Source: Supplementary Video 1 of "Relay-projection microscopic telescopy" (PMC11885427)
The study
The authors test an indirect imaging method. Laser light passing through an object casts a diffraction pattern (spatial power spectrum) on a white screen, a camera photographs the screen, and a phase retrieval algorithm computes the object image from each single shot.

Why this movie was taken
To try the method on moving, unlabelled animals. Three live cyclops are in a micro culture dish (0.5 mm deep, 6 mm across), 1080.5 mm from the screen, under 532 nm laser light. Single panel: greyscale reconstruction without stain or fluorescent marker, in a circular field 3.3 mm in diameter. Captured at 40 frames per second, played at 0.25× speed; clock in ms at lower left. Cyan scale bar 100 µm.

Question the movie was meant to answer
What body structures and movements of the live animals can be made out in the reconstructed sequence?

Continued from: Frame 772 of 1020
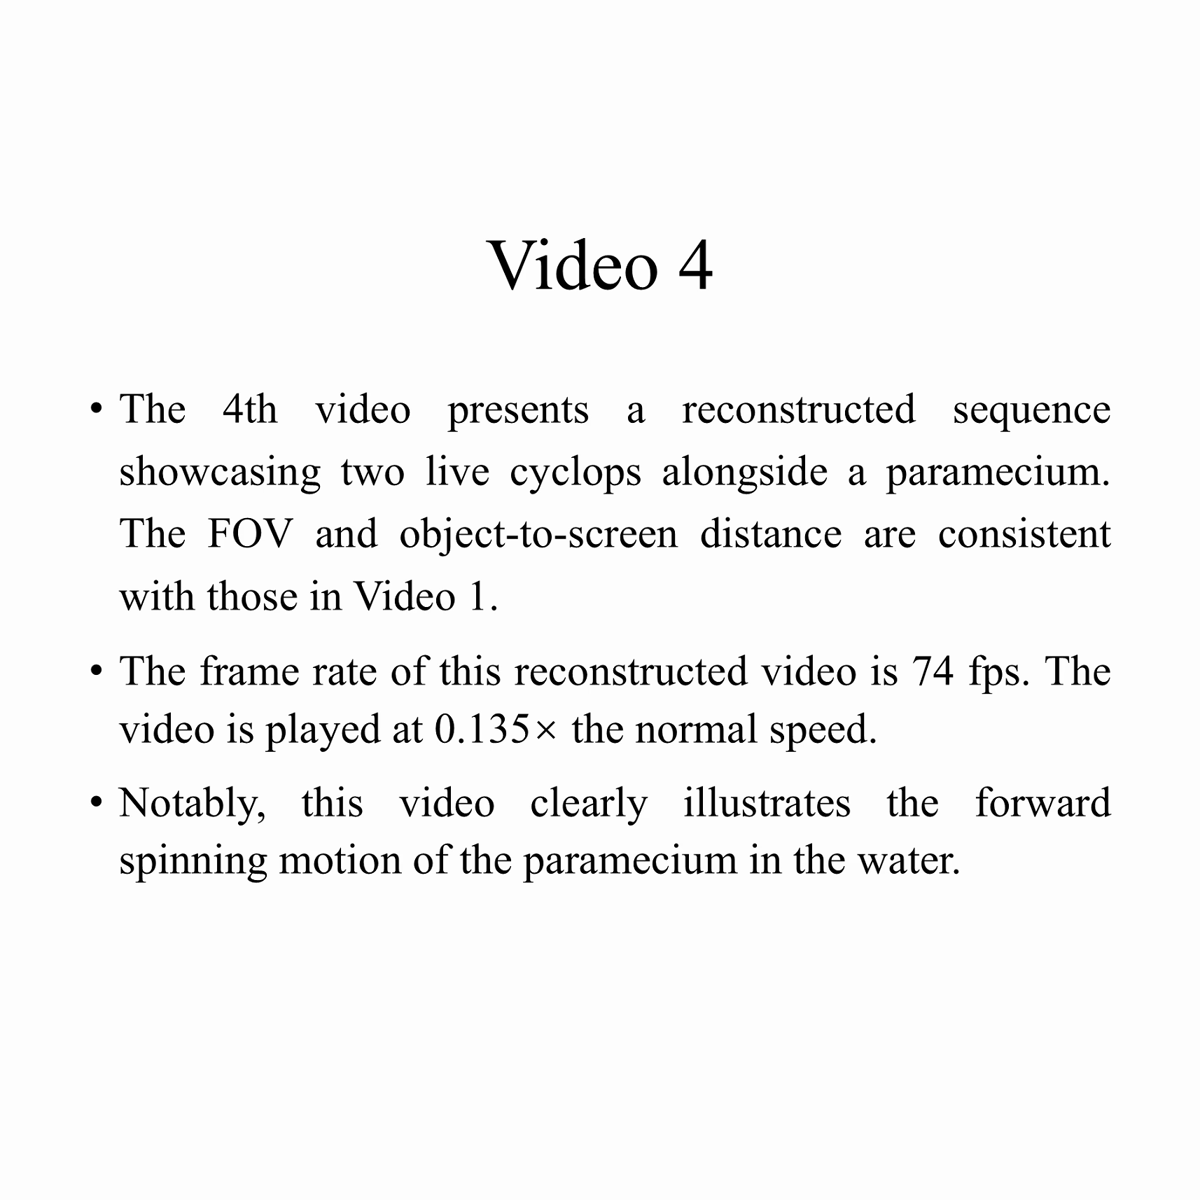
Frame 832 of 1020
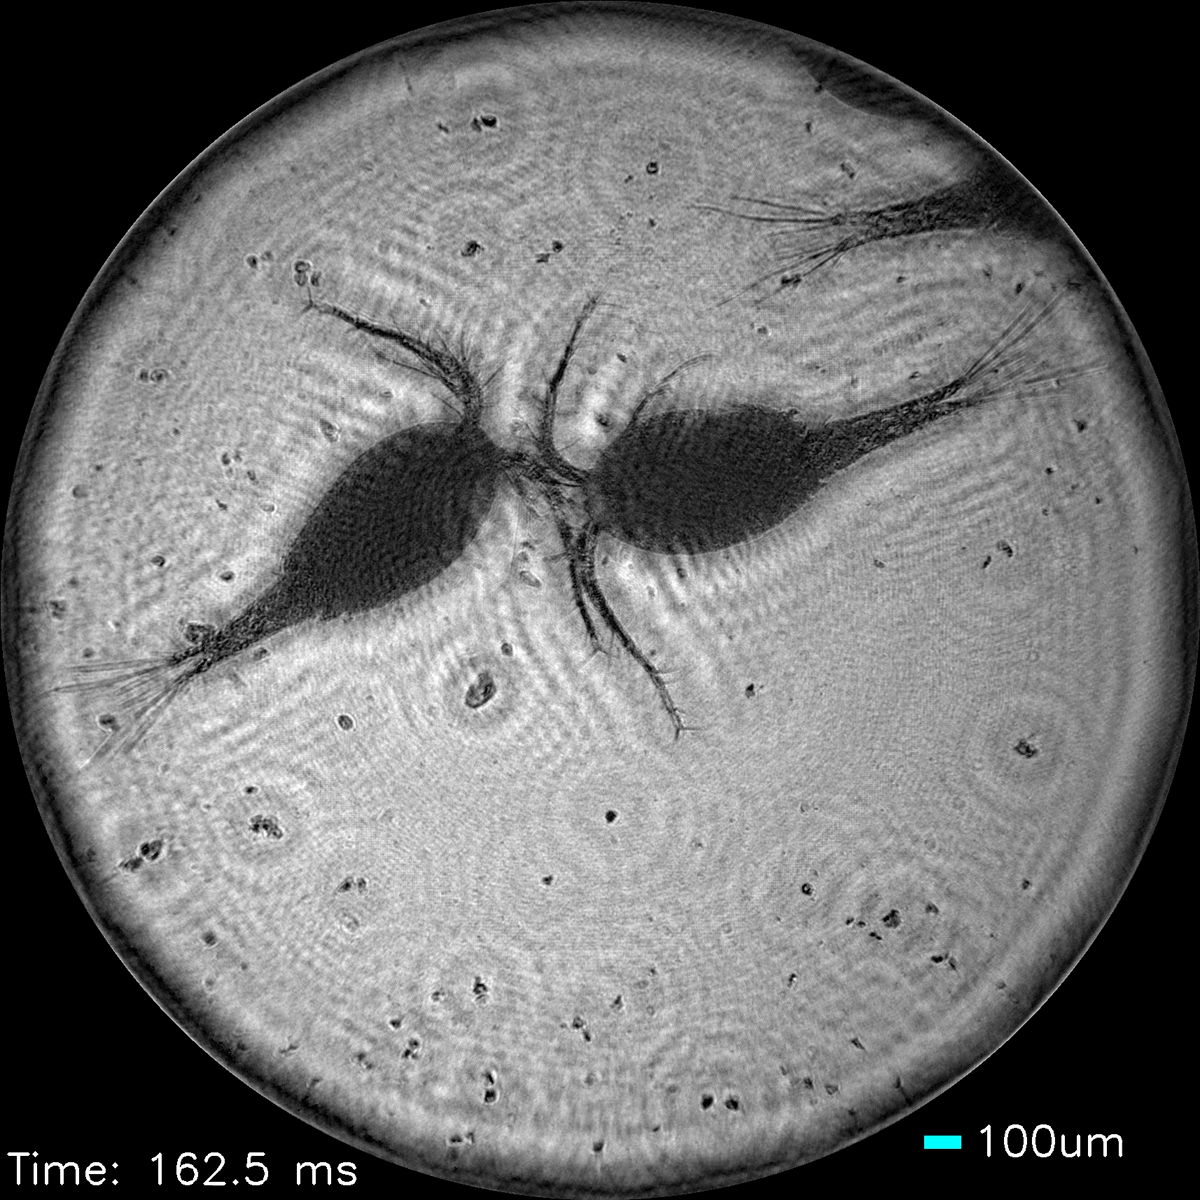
A cyclops swims head-on to a resting one and stops with their antennae overlapping. Its approach takes only from 27 to 135 ms and comes in two pushes: its first antennae bend back, it slows slightly at 81 ms, then it drives on at about 7 mm/s. In all its head advances about 0.8 mm and its body turns roughly 20° toward the other. Swimming-leg strokes probably power each push, but none is resolved. Its antennae are spread again by 135 ms, when it is already motionless, and one now overlaps the other's head and antenna. That could bring chemical or flow cues, though contact is not proved and mate searching or chance remain possible.

The resting animal shifts about 30 µm backward as the other arrives, which is probably a push from the water or a touch, since it makes no stroke and does not leave.

Neither fully shown animal carries egg sacs. A urosome with fanned setae at the field edge belongs to a third cyclops, so the announced pair is not the whole group.

No *Paramecium* can be identified for certain yet. A particle about 0.1 mm long below the pair shifts about 0.12 mm while its neighbours barely move; it could be swimming or drawn along by the cyclops' wake.

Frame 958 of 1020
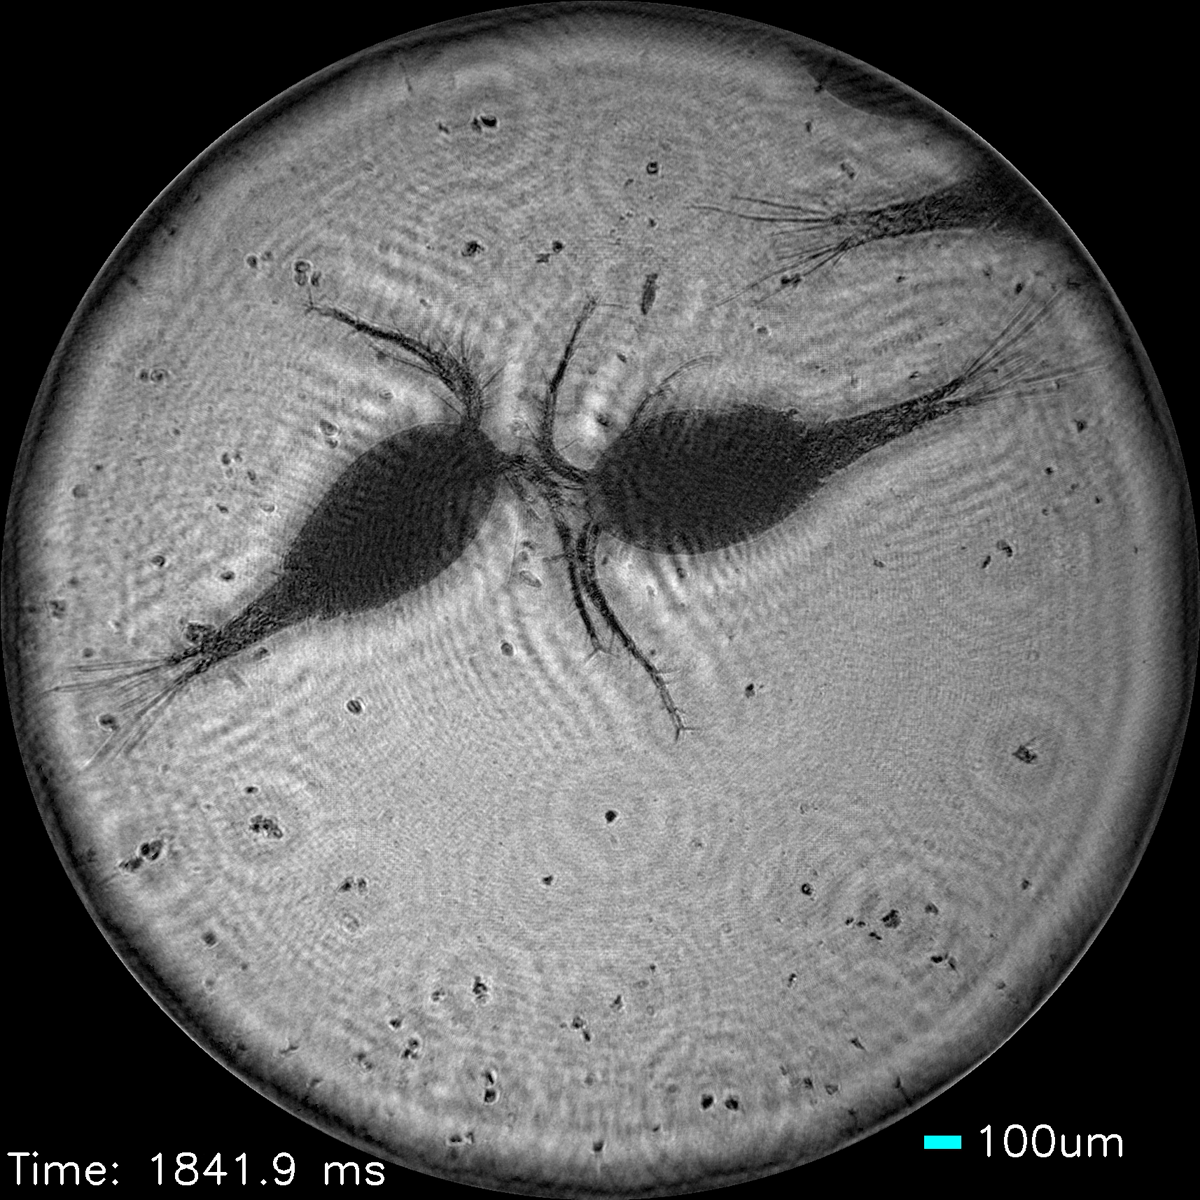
The particle left open is swimming under its own power and is probably the announced *Paramecium*: it covers about 1.2 mm in 1.7 s while all three cyclops and most debris stay still, so a dying wake cannot explain it. Its speed, roughly 0.7–0.9 mm/s, suits ciliary propulsion. The cell changes between a broad oval and a narrow profile only about 45 µm wide, as expected if an asymmetric body spins about its long axis, though tilt or depth change could add to this.

It slips past the overlapping antennae of both cyclops at about 0.55–0.65 s, is lost behind the heads and antenna bases from about 0.85 to 1.2 s, and emerges on the far side. It covers the hidden 0.26 mm at about 0.75 mm/s, the same as in open water, so it was probably neither stopped nor turned back there, and no avoiding reaction is visible.

Neither cyclops moves an antenna or strikes. The ciliate may have passed at another depth, or the cyclops may not have detected it, may be satiated, or may be resting.

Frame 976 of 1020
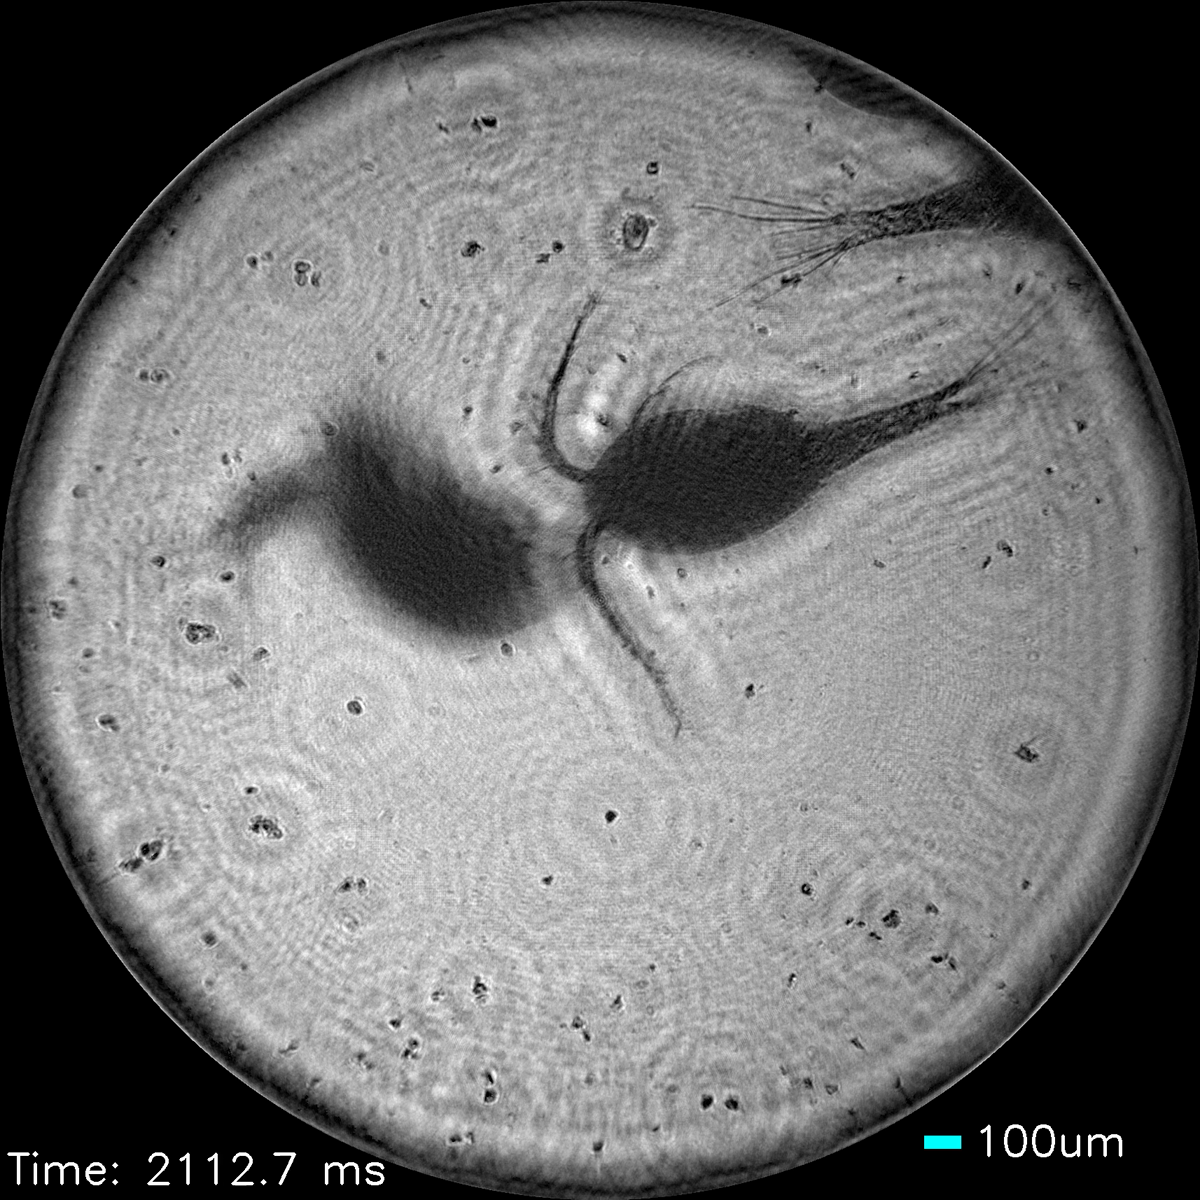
The cyclops facing the resting one breaks its long stillness with a fast, sharp turn, so it was neither immobile nor confined. It first twitches by about 10 µm at 2031 ms, and by 2059 ms its exposed first antenna has straightened slightly, yet at 2086 ms it still holds its old pose. Within the next 27 ms its prosome pivots nearly 80°, close to 3,000° per second, and its urosome bends strongly against it. Trunk muscles probably flex that joint to steer while swimming legs push, though no stroke is resolved. Its antennae vanish, either folded back or lost in motion blur.

The turn withdraws its antennae from its neighbour's, but its head ends close beside the neighbour's antenna base, so the two have not clearly separated. The other cyclops keeps its antennae spread and does not turn.

The presumed *Paramecium* swims on at about 0.6 mm/s, away from both. Its change from narrow to broad profile again fits spinning or tilting. It lies about 0.8 mm from the turning animal's former head position, and on the side it turns away from, so the ciliate was not being struck at. Contact with the neighbour or a spontaneous turn could explain the movement.

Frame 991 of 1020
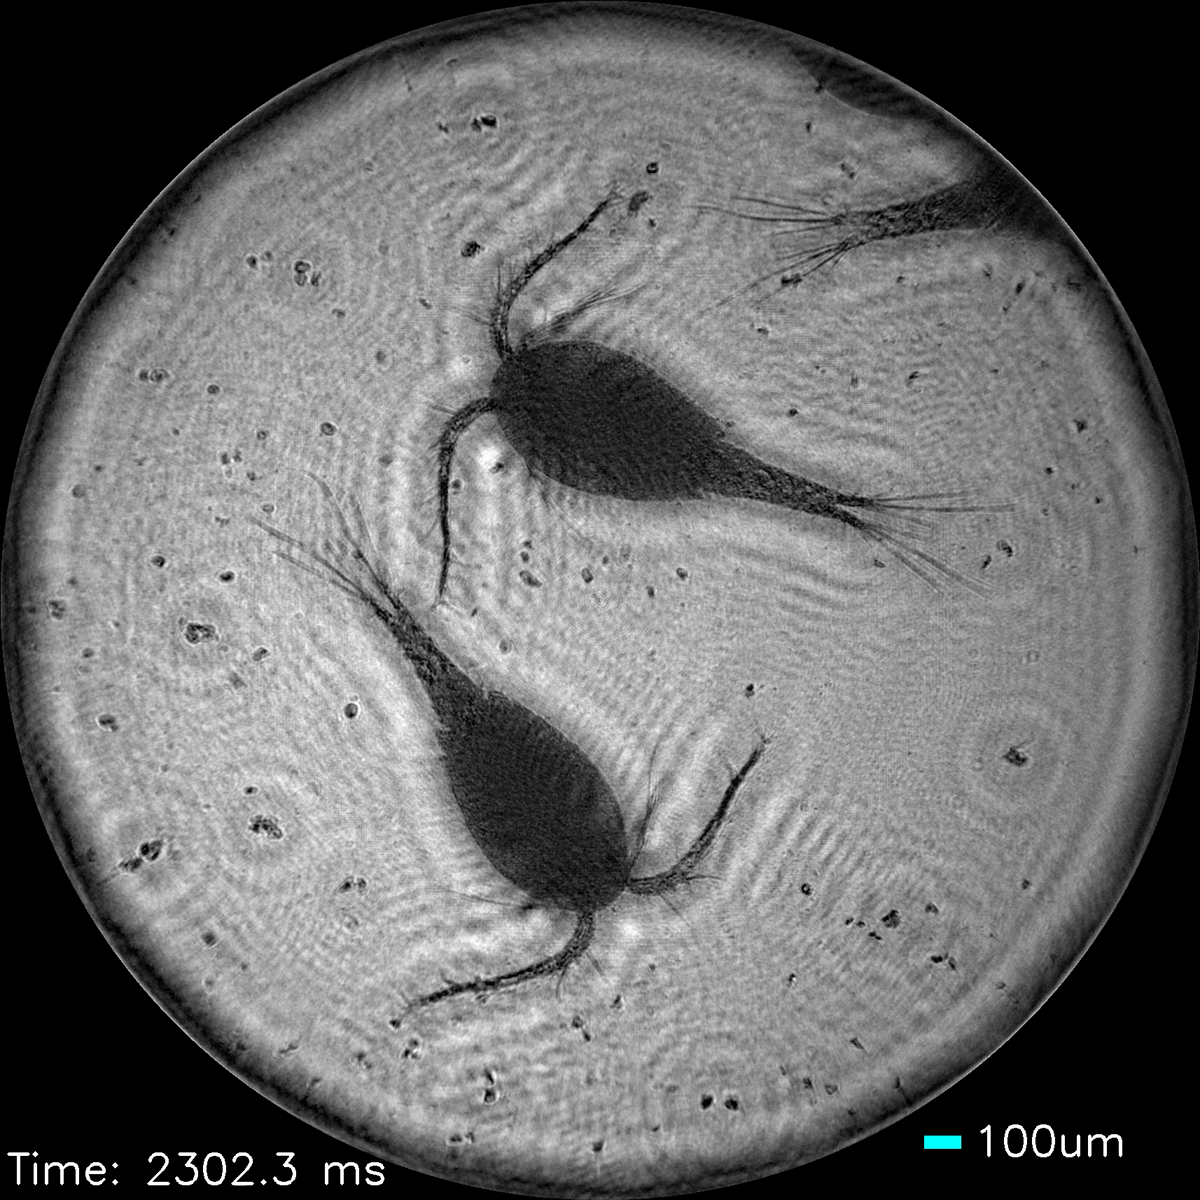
The two cyclops meet head to head and then both jump away. The turning animal straightens its urosome, swings back about 25–30° by 2167 ms and drifts below its neighbour's head. The resting animal then also acts: between 2167 and 2194 ms it hops about 0.1 mm headfirst toward it while the first spreads its antennae, so both contribute to the overlap of heads and antennae. They then stay nearly still for at least 27 ms. Interlaced bristles make contact likely, though projection cannot prove it.

Within the next 54 ms the first animal drives its head about 0.7 mm past, averaging roughly 13 mm/s, while its neighbour shifts 0.3–0.4 mm and pivots about 45°. These last jumps start within one 27 ms step, so which moved first is unresolved. They fit mutual mechanical stimulation of antennal setae, but their antennae had also overlapped for nearly 2 s without a jump. No grasp persists, so this looks like escape rather than mating.

Swept-back, blurred antennae in the faster animal spread again by 2302 ms, when it has stopped; they probably add drag and restore sensing.

The jumps also move the presumed *Paramecium*. It is set back about 45 µm as the first animal turns, and between 2221 and 2275 ms it shifts about 85 µm sideways, twice as fast as it swims, ending beside one antenna tip. Flow from the jumps or that sweeping antenna probably carried it; no strike follows.

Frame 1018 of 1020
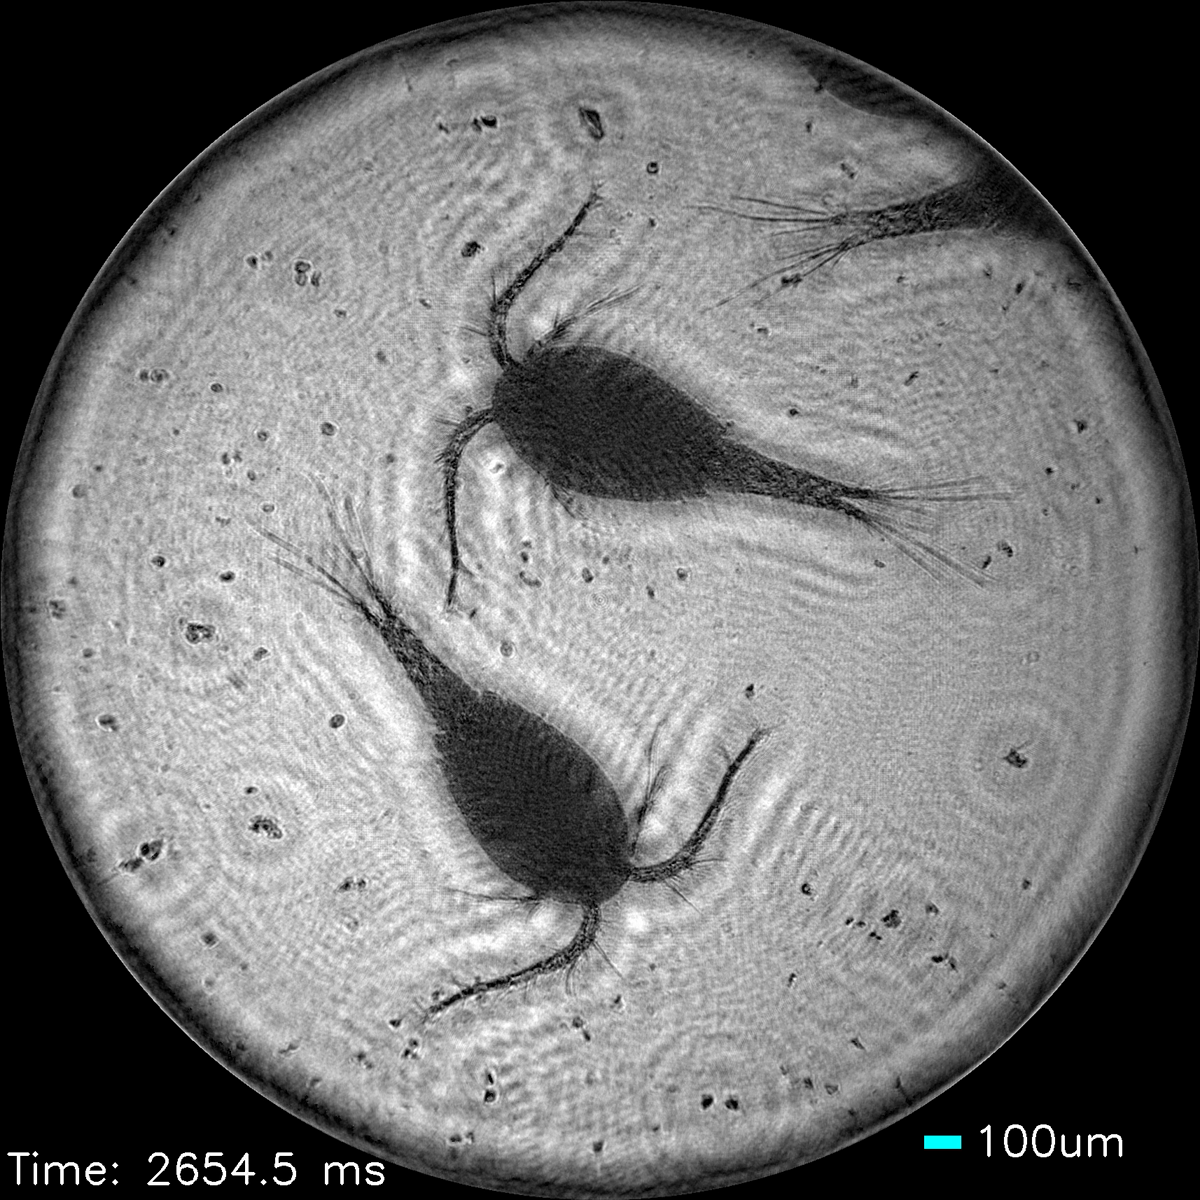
Both cyclops rest after their jumps, so the encounter ends as one brief burst rather than sustained flight or pursuit. The faster animal is already stationary at 2302 ms, within about 50 ms of its leap, and over the next 350 ms its body shifts by only about 10 µm, while its neighbour turns a few degrees. Both keep their first antennae spread, with tips shifting only tens of micrometres. In other work, small copepods stop quickly once leg strokes cease because drag at this size overwhelms inertia; spread antennae probably add to it. Neither turns back toward the other, which further weakens the mating interpretation.

The presumed *Paramecium* barely moves for the first 54 ms beside the resting animal's antenna tip, while its outline shortens and rounds as if it tilts toward the viewing axis. It then swims about 0.23 mm away on a new heading, at roughly 0.85 mm/s. A turn through the viewing axis explains the pause better than a stop, though a brief ciliary slowdown is not excluded. Its profile broadens and narrows again, about 0.4 s after the previous narrow view; this repeat supports spinning, since one chance tilt would not recur so regularly. The antenna tip makes no strike-like movement, so the ciliate leaves unpursued. Predation is not shown here, though a longer recording could differ.

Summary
The sequences, each with its own clock, compare animals driven by limbs or body-wall muscle with a cell probably driven by cilia. In the first, three cyclops alternate rests with brief jumps. A burst near 1.0–1.3 s starts with the small, probable male, then the lower egg-bearing female, then the other. The lower female rests from 1.3 s; the other swims on until about 2.25 s and shifts once more as the small animal arrives. It visits both (2.8–4.4 s) and hops away. In the second, *Moina* moves in bursts of 0.3–0.5 mm within 50–100 ms, rowing its second antennae, while *Simocephalus* stays put and a fleck slides along its carapace margin. In the third, a smaller cyclops touches, mounts and holds across a female's egg sac for about 0.2 s near 1.4 s, then leaves after 2.0 s; her body never moves. A *C. elegans* pauses, then bends at about 1.7 cycles per second, with waves running from the band to its free tip. In the fourth, the probable *Paramecium* swims at about 0.6–0.9 mm/s. Two cyclops meet head to head at 2194 ms, jump away by 2275 ms, displacing the ciliate, then stop with first antennae spread.

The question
The movie answers this partly. Prosome, urosome, caudal rami and setae, first antennae with bristles, and paired egg sacs with individual egg outlines are clear (frames 73, 268, 571, 1018). Gut, ovary, heart and eye are not, because the bodies are too opaque. Hops, turns, urosome bending and rests can be followed (frames 118–268, 976–1018), as can worm bending (697–769). Individual swimming-leg strokes are never resolved, and cyclops antennae blur or vanish during jumps, but *Moina* is twice caught mid-stroke (749 and 4296 ms). Trunk flicker in *Simocephalus* matches that of empty water and reports no limb beat. The *Paramecium*'s profile narrows about every 0.4 s, which supports the spinning stated on the card: if each turn shows two broad faces, that is about 1.2 turns per second, close to the 1 per second measured elsewhere (PMC9946239). Tilt still contributes. Projection leaves contact and depth uncertain.

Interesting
1. Antennal overlap alone may not trigger escape in cyclops. Two animals kept their antennae overlapped for nearly 2 s, and a ciliate passed them, without a jump; both jumped only after one turned, the other hopped forward and the heads met. Sudden touch or flow may matter more than contact itself. Confidence is low, from one encounter. Two-view imaging at over 1,000 frames per second, plus controlled slow and fast probe touches with and without setae, would test this.

2. Smaller animals with bent antennae came close to egg-bearing females, at or across their sacs, and the females mostly stayed put; one shifted slightly as the visitor arrived. This could be mate searching directed at unresponsive females. Confidence is low, since sex and contact are unproved and confinement or poor condition could contribute. Sexing the visitors and comparing gravid with virgin females in deeper water would help.

3. *C. elegans* at a debris-lined band stayed nearly straight for about 0.35 s, then swam at a near-normal rhythm, so the boundary may affect bout timing or shape more than rhythm. Confidence is moderate for the rate, low for any effect of the boundary, because no worm swam away from it. Curvature maps of the same worms near and away from an edge would test it.

